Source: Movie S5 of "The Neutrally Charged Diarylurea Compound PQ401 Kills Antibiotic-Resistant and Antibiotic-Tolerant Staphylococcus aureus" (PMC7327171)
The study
The authors study a small diarylurea compound, PQ401, as a possible agent against Staphylococcus aureus, and test how it interacts with lipid membranes of bacterial and mammalian composition. They use giant unilamellar vesicles (GUVs): artificial spheres bounded by one lipid bilayer, containing no cells or proteins.

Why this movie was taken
It is the solvent control for the mammalian-type membrane. The GUV is made of POPC and cholesterol (7:3) and labelled with 0.05% 18:1 Liss Rhod PE, a fluorescent lipid that marks the bilayer (shown in grey). It received 0.1% DMSO only, without PQ401, added at t = 0 s. Single panel, fluorescence microscope, 63× objective. The printed clock runs from 0 s to 300 s; scale bar 10 µm. The frames do not print the treatment; it is taken from the caption and file number. GUVs were left to settle on the bottom of the well before the addition.

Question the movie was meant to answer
What, if anything, happens to the shape, outline and brightness of a mammalian-type vesicle over time after solvent alone is added?

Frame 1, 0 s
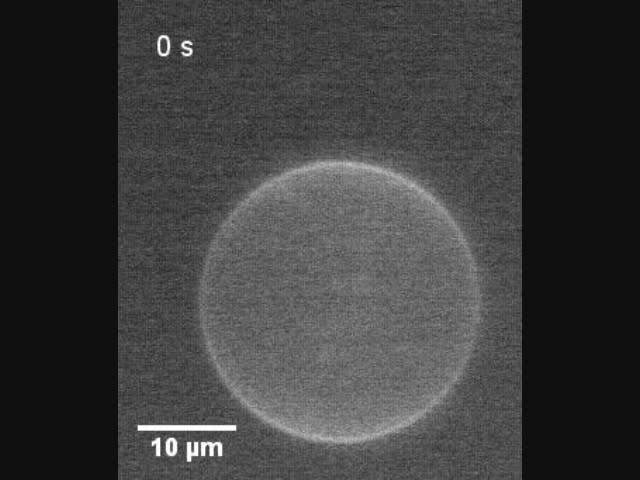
The membrane here is a single lipid bilayer closed into a sphere about 28 µm across, with water inside and out and no proteins, cytoskeleton or metabolism to reshape or repair it. POPC supplies a fluid, loosely packed bilayer. Cholesterol slots between its chains, ordering them and making the sheet thicker, stiffer and less permeable, as in mammalian plasma membranes. At this 7:3 ratio, the mixture is generally expected to form one uniform fluid phase. Shape depends on membrane area relative to enclosed volume: spare area permits undulations or buds, while a full vesicle is held round by tension.

The test is whether 0.1% DMSO alone disturbs that balance. DMSO can loosen lipid packing at far higher concentrations, but little effect is expected at this dose.

At solvent addition, the vesicle appears intact and at least mildly taut: Liss Rhod PE traces a smooth, closed, nearly circular outline without visible buds, folds or gaps. The rim is somewhat stronger along two opposite arcs, but grades smoothly without sharp borders, so it gives no clear sign of lipid domains; dye orientation under the excitation light may explain it. The interior glow probably comes from out-of-focus membrane above and below, since the dye is lipid-anchored, so it does not report lumen contents.

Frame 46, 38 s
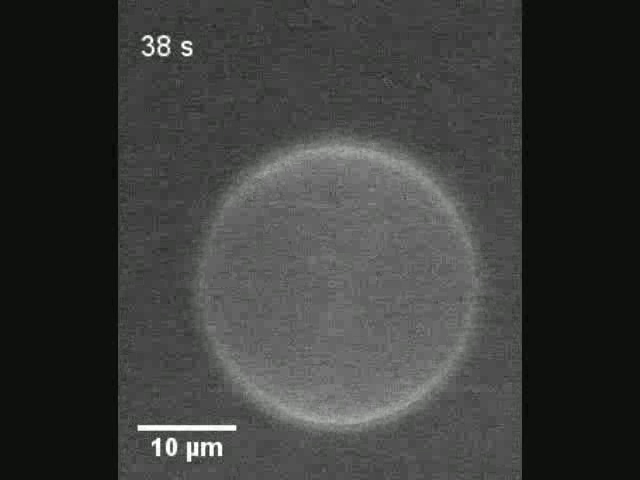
The bilayer keeps its area and enclosed volume through the first 38 s with DMSO: the outline remains a closed circle about 28 µm across, with no bud, fold or gap along it. A stable diameter argues against marked osmotic swelling or shrinkage. DMSO crosses lipid bilayers quickly in other work, so its small osmotic load probably evens out.

The outline is not quite all of the labelled lipid. A very faint, bent fluorescent strand lies within it from the first seconds, less than a tenth as bright as the rim. It changes shape over seconds and travels with the vesicle. It may be an inward membrane tubule, an enclosed chain of tiny vesicles, or lipid lying above or below. Vesicles that look taut and spherical can carry inward tubules, though that was seen mainly in charged membranes (PMC6081385). Its early presence gives no sign that DMSO made it.

The vesicle drifts about 1.7 µm without deforming, through flow or stage drift. From about 30 s, and most from 35 s, the Liss Rhod PE rim becomes broader and softer all round and its brightest line shifts slightly inward. This is expected when the equator leaves the focal plane, so it gives no evidence of lipid loss or shrinkage.

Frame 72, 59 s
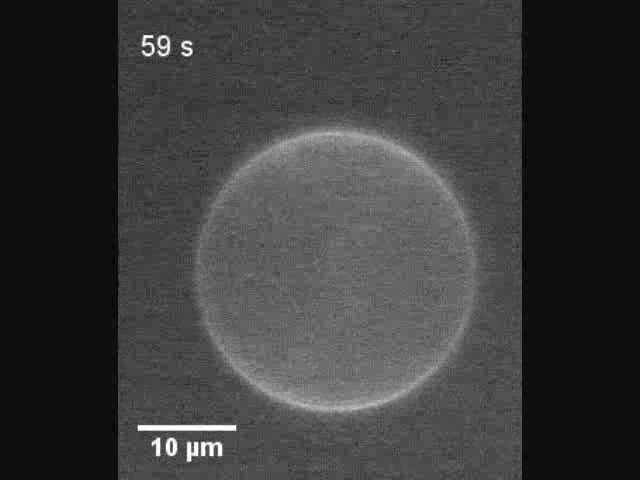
The bilayer still holds its shape after nearly a minute with the solvent. Its outline stays closed, smooth and circular at about 28 µm, with no bud or gap, so neither the area of the main sphere nor its enclosed volume has changed measurably.

The Liss Rhod PE rim, blurred at 38 s, recovers most of its sharpness by about 41–42 s, although it stays a little broader than before the blur. This quick return, with the rim back at its former diameter and nearly its former brightness, supports the reading that the equator had moved out of focus; lost lipid would not be expected to return within seconds. The faint strand within the outline is still there and has bent into a new shape, as a soft, mobile lipid structure would.

The rim stays stronger along the same two opposite arcs while the vesicle drifts a further 1.4 µm. Lipid domains in a fluid membrane would usually wander or merge, so this fixed, gradual pattern fits dye orientation relative to the light better, though a non-rotating vesicle leaves some doubt. The drift, faster than before but without deformation, probably still reflects flow or stage movement.

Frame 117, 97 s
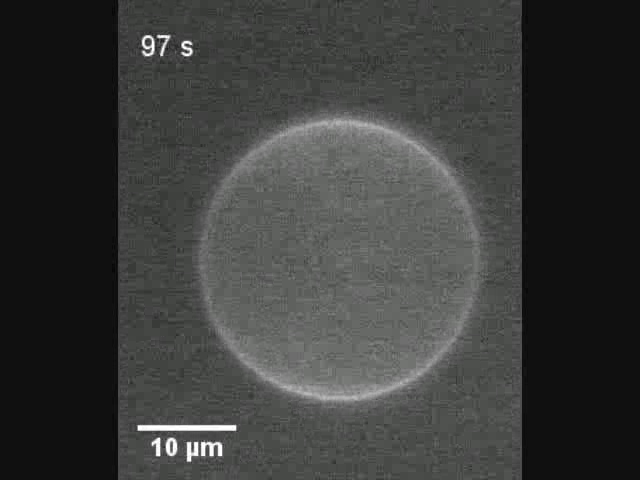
The vesicle does not visibly respond to the solvent between 59 and 97 s. Its outline remains a closed, smooth circle about 28 µm across, with no bud, fold or lasting gap. Water crosses lipid bilayers within seconds to minutes in other work, so a sustained osmotic imbalance should have begun to slacken or tighten the membrane by now; the steady outline suggests that inside and outside are close to balanced. Small or brief pores cannot be excluded, because Liss Rhod PE marks the membrane and not what leaks through it.

The faint strand keeps rearranging within the outline: at about 75–87 s part of it curls into a loop several micrometres across, then opens again. Bending over seconds suits a thin lipid tubule or chain moved by thermal agitation better than rigid debris, although its depth is unknown.

The Liss Rhod PE rim shows no sustained loss of brightness, so there is no sign of lipid being stripped from the bilayer or of strong bleaching. The same two opposite arcs remain stronger. The vesicle drifts about another 1.2 µm without deforming, at about half its previous speed, as expected if flow from the addition is dying down, though stage drift remains possible.

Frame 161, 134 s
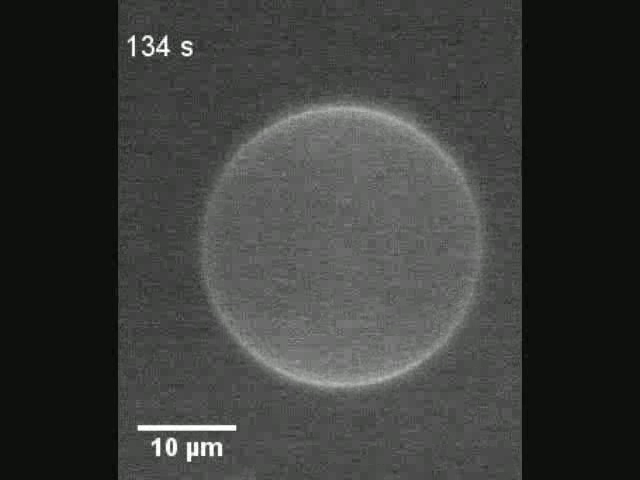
The bilayer still keeps its area and enclosed volume after more than two minutes with the solvent: its outline remains a closed, smooth circle about 28 µm across, with no bud, fold or gap. DMSO has had ample time to cross the membrane and equilibrate, so the unchanged diameter strengthens the view that 0.1% neither adds noticeable area to the sphere nor leaves a lasting osmotic imbalance. The Liss Rhod PE rim keeps the same width and nearly the same brightness on its strong and weak sides, and the two stronger arcs keep their orientation.

The faint strand draws into a more compact shape by about 110–120 s and is hardest to see at about 125–134 s. Because the rim does not change with it, the strand has probably moved in depth or straightened toward the line of sight, without the membrane taking it up.

The vesicle moves about 1.4 µm without deforming, mostly after about 109 s. This renewed movement weakens the earlier suggestion that flow from the addition was dying down; stage drift or slow convection in the well now seems at least as likely.

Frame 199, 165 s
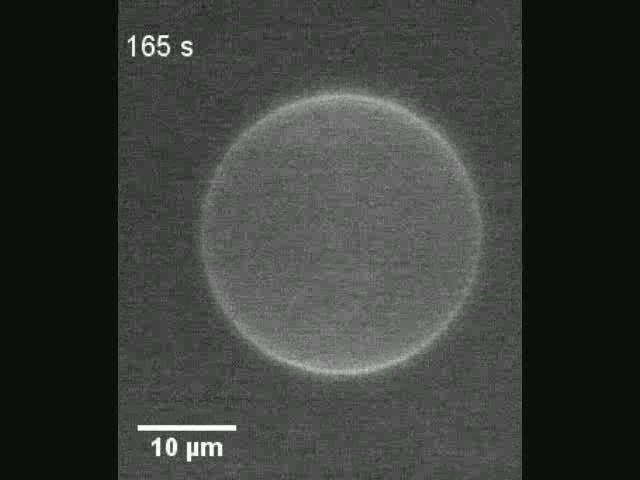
The vesicle shows no visible response to the solvent between 134 and 165 s. Its outline remains a smooth, closed circle, without buds, folds or a lasting gap. The diameter holds at 28.0 µm to within a few tenths of a percent, which limits any change in the sphere to less than about 1% in membrane area and little more than that in volume. In other work, bilayers typically rupture after only a few percent of area stretch, so the intact, constant outline argues against strong swelling, but it cannot exclude slight changes in tension or packing. A thin tubule holds so little membrane that lengthening or withdrawing it would not show in the diameter.

The faint strand is visible again, now drawn out across the middle of the vesicle with a brighter knot near the centre. The Liss Rhod PE rim and the glow within it stay at similar strength, giving no sign of progressive lipid loss. The same opposite arcs remain stronger. The whole vesicle moves about 1.3 µm in a fairly steady, one-way drift without deforming, which suits stage drift or slow convection better than random Brownian motion.

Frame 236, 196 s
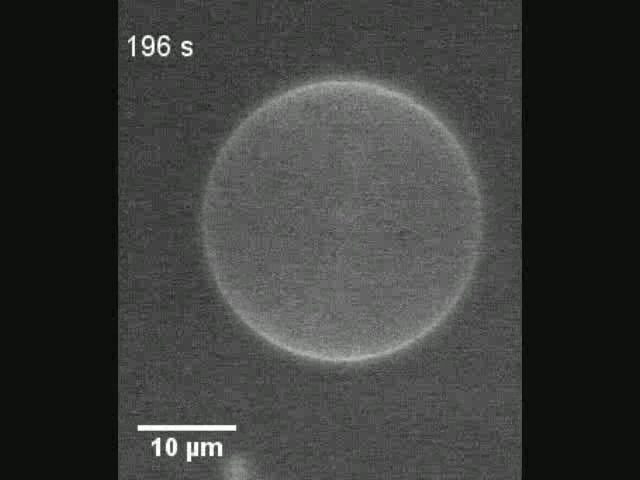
The vesicle shows no measurable response to DMSO between 165 and 196 s: its outline remains a closed, smooth circle 28.0 µm across, without buds, folds or a visible gap. The Liss Rhod PE rim and inner glow stay similar within frame-to-frame variation, and the same opposite arcs remain stronger, so there is still no sign of lipid loss or membrane reorganisation. The faint strand still spans the middle of the vesicle, shifting from one tilt to another.

A small, blurred fluorescent body, probably another vesicle or a lipid clump out of focus, comes in from outside the field from about 171 s, becoming clear by about 186 s. It stays roughly 13–14 µm from the vesicle's membrane with no visible tether, so it does not look like lipid shed by this membrane. It moves in broadly the same direction as the vesicle, which itself shifts about 1.3 µm without deforming. This shared motion strengthens the case for stage drift or bulk flow over independent Brownian movement, but cannot tell those two apart.

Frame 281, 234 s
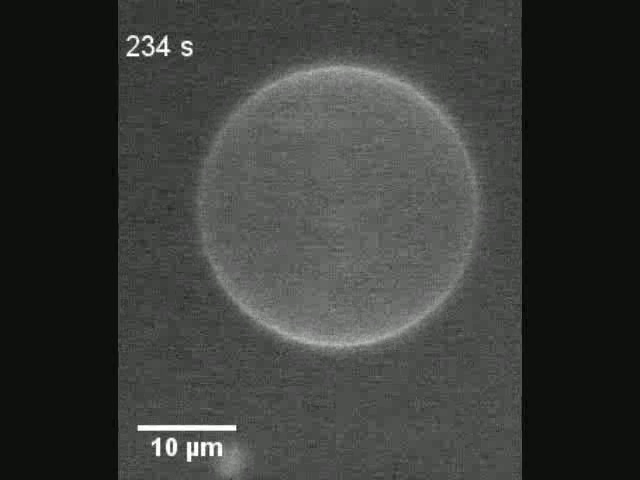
The vesicle still shows no measurable response to the solvent by 234 s. Its outline remains a smooth, closed circle about 28 µm across, with no bud or gap, so the sphere's area and enclosed volume are holding. The Liss Rhod PE rim and inner glow vary only slightly between frames, and the same opposite arcs stay stronger, giving no sign of progressive lipid loss. The faint strand within the outline now shows as two or three knots in a line, as a beaded tubule or a chain of small vesicles might.

The vesicle drifts about 1.5 µm more without deforming. The small fluorescent body first moves the same way, then turns partly back by about 1 µm after about 221 s while the vesicle does not. Stage drift alone would shift both equally, so this divergence qualifies the earlier reading of shared motion: the body also moves independently, probably through Brownian motion, which is stronger for small objects, or local flow. Its reversal without any pull on the nearby membrane also fits the absence of a visible tether.

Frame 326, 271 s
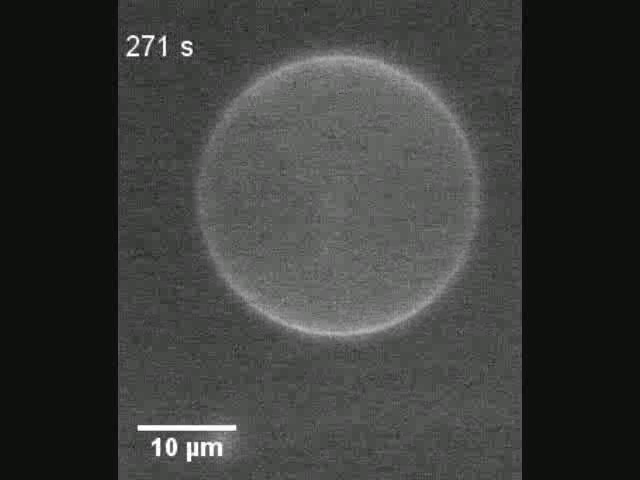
The vesicle still shows no measurable response to the solvent by 271 s. Its outline remains a smooth, closed circle about 28 µm across, without a bud or gap, so neither slow swelling nor gradual loss of membrane area is building up late in the recording. The Liss Rhod PE rim and inner glow vary only slightly between frames, and the same opposite arcs stay stronger.

The strand within the outline becomes easier to see. By about 240 s it ends in two bright knots, one near the centre and one some 5–7 µm from it, and both remain at 271 s. Lipid gathering into knots along a tubule or chain would look like this, but so would the same structure moving nearer the focal plane; the unchanged rim gives no sign of membrane being drawn from the sphere.

The vesicle drifts about 1.1 µm without deforming, most of it by about 259 s. The small fluorescent body wanders sideways and back, ends slightly nearer the vesicle and becomes more diffuse and moderately dimmer. The rim keeps its strength, so the body has probably moved in depth; the printed label covers part of it, which makes its fading hard to judge. Its erratic path supports independent Brownian motion on top of the shared drift, and it makes no visible contact with the vesicle.

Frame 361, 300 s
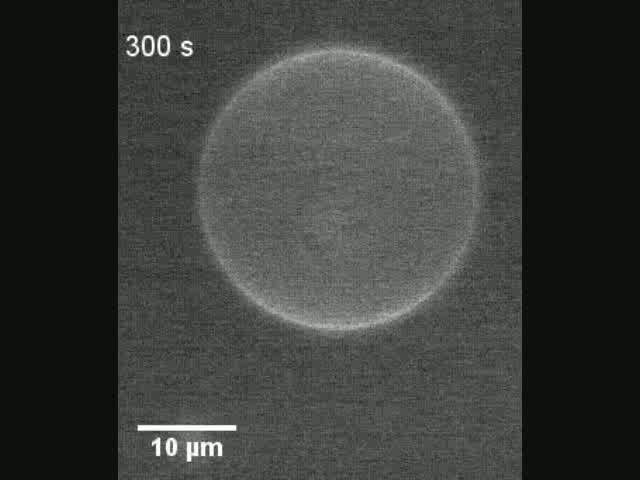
The vesicle completes five minutes with 0.1% DMSO without a measurable response. Its outline remains a smooth, closed circle 28.0 µm across with the same two stronger arcs, so the sphere's area and enclosed volume are holding. Liss Rhod PE brightness above the surroundings ends only about 4% lower on the rim, and under 10% lower over the whole vesicle, than at the start; slight bleaching or uneven illumination explains this more simply than lipid loss. Drift slows to about 0.7 µm, again without deformation.

The knots within the outline draw together by about 276–281 s into one diffuse, elongated patch a few micrometres long, which is still distinct, though fluctuating, near the end. It continues the faint strand that has been inside the outline all along. It is probably lipid enclosed in the vesicle or lying on its upper or lower membrane, and it is separate from the small body outside, which remains visible. An inward tubule or fold cannot be excluded, but the unchanged rim gives no sign of new membrane being taken up.

For this vesicle, neither the solvent nor the illumination visibly reshapes the outline of a POPC–cholesterol bilayer over 300 s. One vesicle with a membrane dye cannot rule out small leaks or subtle packing changes.

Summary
The vesicle is a single POPC–cholesterol bilayer around water, with no proteins or energy supply, so its shape depends on membrane area, enclosed volume and tension. Cholesterol orders the POPC chains, and in other work this makes such bilayers stiffer and less permeable while leaving them fluid. From 0 to 300 s with 0.1% DMSO, the bilayer's outline stays a closed, smooth circle 28.0 µm across, without visible buds or lasting gaps. The sphere's area and volume therefore hold within measurement limits, as expected if DMSO crosses the membrane and evens out; simulations and cell work place its membrane loosening at much higher doses (PMC3404987). The Liss Rhod PE rim softens from about 30 s and mostly sharpens again by 42 s, through focus. The vesicle travels about 11.5 µm without deforming, probably through stage drift or slow flow. A very faint fluorescent strand lies within the outline from the start, keeps changing shape, shows two bright knots by about 240 s and one patch by about 280 s. A small fluorescent body enters nearby from about 171 s and later becomes dimmer and more diffuse.

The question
After solvent alone, this vesicle shows no measurable change in size, shape or continuity of outline: the frames at 0, 59, 165, 234 and 300 s show the same smooth circle, merely displaced, with a diameter constant to within a few tenths of a percent outside the brief blur. Liss Rhod PE brightness above the surroundings falls by only about 4% on the rim and under 10% over the whole vesicle, which slight bleaching or uneven illumination could explain. The movie answers clearly for gross shape, outline and brightness in this vesicle, but only partly for membrane integrity. Small leaks, packing changes and thin tubules or buds away from the equator could escape detection. One vesicle also cannot show how much others vary, and this control alone says nothing about PQ401.

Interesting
1. Two opposite arcs of the rim stay brighter throughout, along a fixed axis even as the vesicle moves. Two other POPC–cholesterol vesicles in the study, treated with PQ401, have arcs along nearly the same axis, whereas the DOPC/DOPG solvent control is almost even. A shared axis is hard to explain by lipid domains and points to dye orientation relative to polarised excitation or detection (fairly confident). Rotating the polarisation should rotate the arcs.

2. The faint strand within the outline bends, loops at about 75–87 s and gathers into knots and then a patch after about 240 s. It could be an inward tubule, a chain of enclosed vesicles, or lipid above or below (low confidence). Inward tubules occur in vesicles that look taut and spherical, though mainly in charged ones (PMC6081385). It is there in the first seconds, so DMSO need not have made it. Confocal z-stacks, with frames before the addition, would settle this.

3. The vesicle moves mostly one way, whereas the small body partly reverses after about 221 s. Shared drift plus the body's own Brownian motion is plausible (moderate confidence), implying that the two are not linked. The study's vesicle with 4 μg/ml PQ401 drifts the same way at a similar speed, so the drift is not a solvent effect and may belong to the stage. Tracking against beads fixed to the glass would separate stage drift, flow and diffusion.

